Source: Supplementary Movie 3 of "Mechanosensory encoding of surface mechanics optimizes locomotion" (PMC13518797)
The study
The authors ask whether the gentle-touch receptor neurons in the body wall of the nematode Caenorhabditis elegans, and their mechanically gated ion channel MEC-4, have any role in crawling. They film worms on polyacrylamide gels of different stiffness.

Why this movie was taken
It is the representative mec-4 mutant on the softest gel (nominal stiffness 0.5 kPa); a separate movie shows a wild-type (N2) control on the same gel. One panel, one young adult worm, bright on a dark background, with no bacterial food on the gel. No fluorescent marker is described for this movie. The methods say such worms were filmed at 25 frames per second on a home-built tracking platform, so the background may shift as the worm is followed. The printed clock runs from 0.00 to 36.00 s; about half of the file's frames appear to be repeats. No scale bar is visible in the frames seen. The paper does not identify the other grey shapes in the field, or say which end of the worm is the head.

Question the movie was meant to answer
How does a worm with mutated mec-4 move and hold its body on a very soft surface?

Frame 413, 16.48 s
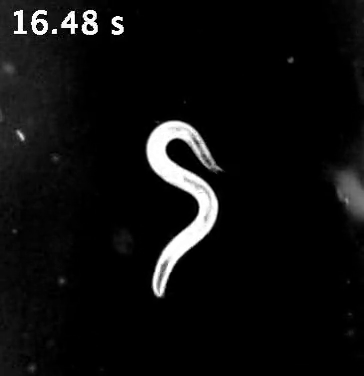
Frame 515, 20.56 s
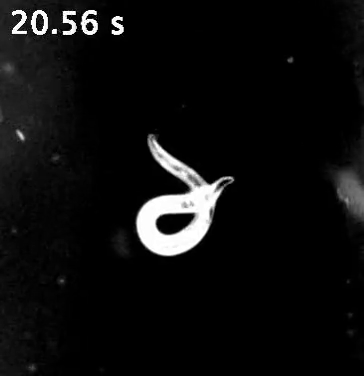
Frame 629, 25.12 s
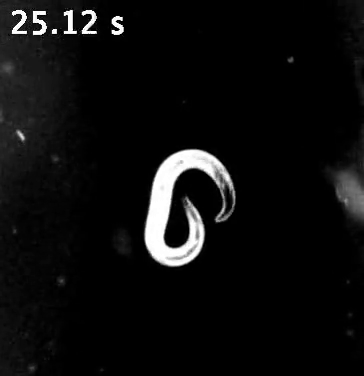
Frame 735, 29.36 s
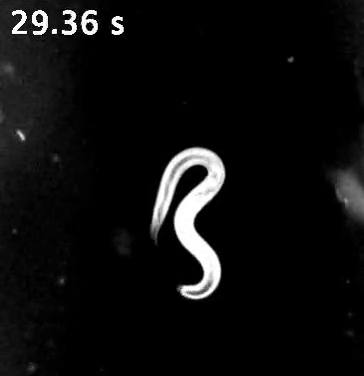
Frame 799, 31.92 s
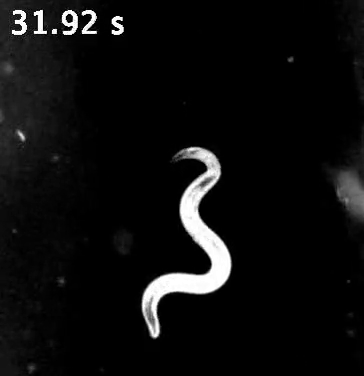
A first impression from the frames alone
The reorientation overshoots to about a full circle and restores the original heading. Frames: before the turn the head points down the same general line that it points along again at 28.8-29.4 s. In between it swings continuously in one rotational sense: round its own trunk (17.44-19.52 s), out across it (20.56-21.60 s), over and back down (22.56-25.12 s), then inward to the trunk (25.68-26.72 s) before straightening onto the old heading. The notes already record that the head position returns close to its 13.12 s place; the cancelled heading is a further point. Established: omega and delta turns normally give a new direction. Inference: the turn may lack a timely stop signal, from proprioception or body touch, or this may be chance local search.

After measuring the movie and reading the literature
A crawling worm's turn goes nearly full circle
In one event, a touch-channel mutant worm backed up briefly, bent twice in a row to the same side, turned its body about 340 degrees and left in nearly its old direction, probably an extreme case of a known over-turning manoeuvre.

What could not be tested comes first. This is one turn in one worm. No main figure could be opened, the ventral side is not visible, and no wild-type coil was available to compare. The cause is therefore untested.

What is seen: the worm crawls forward, backs up briefly at about 15.0-17.4 s, coils, crosses its head over its trunk, slides out, bends again to the same side and crawls away. I followed the body axis through the coil, by skeleton where the body was open and by hand in 17 overlapping frames. Whole-body heading went from -121 +/- 17 deg to -459 +/- 4 deg, a clockwise rotation of about 340 deg ending 12-22 deg from the old direction. Dropping every hand-traced frame gives the same value.

Several of the first reader's details fail. At 28.8-29.4 s only the head lay on the old line; the body had turned 275 deg and regained its heading at 31.5-34 s. The head unbent twice, by about 94 and 125 deg, so the motion was not one continuous swing. The curvature map shows two stacked same-side bends. Heading before the turn itself wandered between -157 and -85 deg, and the regained heading was soon lost to another clockwise coil.

The likeliest account is a known behaviour. PMC5030097 describes delta turns: off-food worms cross the head over the body and over-turn through the ventral side. The peak bend here, 400-470 deg, is near that class by my conversion. Two facts count against a simple match: this event took 12-15 s rather than about 6 s, and it had two bends rather than one pulse. A random final heading would fall within 20 deg of the old one about one time in nine, so a single restored heading is weak evidence.

A missing stop signal is not shown. The first bend relaxed before the second. Of three deep turns in another mec-4 worm, on a stiffer gel, none came near 360 deg; they ended roughly 150-170 deg away. The one wild-type turn on the same gel was about 100 deg and not a coil. High curvature on soft gel, which the paper reports for mec-4, could also carry the head further.

I found no turn angles or heading cancellation in the text passages, supplement or review file searched. What remains new is a single mutant example at the extreme of a known manoeuvre. Counting rotation per turn in the 22 mec-4 and 25 wild-type soft-gel worms listed in Table 3 would decide whether MEC-4 matters.

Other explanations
1. Missing stop signal (body touch or proprioception) because MEC-4 is absent. About 8%. The needed test, per-event rotation in many N2 and mec-4 worms on soft and stiff gels, plus SMD/RIV imaging, cannot be run here. For: two same-side bends ran together; mec-4 worms have higher curvature on soft gels; another clockwise coil followed at 35 s. Against: the head unbent twice, so the first bend did relax; 0 of 3 deep turns of another mec-4 worm came near 360 deg, though on a different gel.

2. Soft gel and generally high curvature carried the head further, without a turn-control fault. About 15%. For: total bend reached about +300 deg to the other side at 14.4 s in ordinary crawling. Against: the one N2 turn on the same gel was only about 100 deg. Not separable from the main explanation here.

3. Tracking, rotation or splice artefact. Under 2%. The net rotation survives dropping every hand-traced frame and the background was still during the turn.

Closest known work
Nearest: PMC5030097 (opened), 'Resolving coiled shapes'. Same: off-food worms cross the head over the body and over-turn; whole-body orientation is followed through coils; similar bend amplitude. Differs: a single curvature pulse of 6 +/- 2 s on agar; here a mec-4 mutant on soft gel, two bends, about 340 deg. Left as new: only this single mutant example at or near the extreme, with the old heading regained. The histogram image was not seen.

PMC13246447 (opened in passages): RMD, SMD and RIV encode turn angle, and head-steering neurons affect turn amplitude. The passages returned do not address MEC-4.

PMC6062986 (not opened, abstract): tyramine and SER-2 in omega turns.

PMC6010301 (not opened, abstract): TRPC proprioception in SMDD; relevant to a stop signal, not MEC-4.

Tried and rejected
- Automatic skeletons through self-overlap gave lengths of about 150-210 px instead of about 300; replaced by hand tracing, then the net result was re-tested without it.
- Head angle alone carries the normal head swing; whole-body mean used instead.
- Dorsal or ventral side was not decidable: the body is saturated.
- Third Movie 7 turn: most pre-turn skeletons failed; only three near-full-length frames were used, so its value is rough.
- Right background patch was unreliable at some times.
- Request for main Fig. 2 was refused.

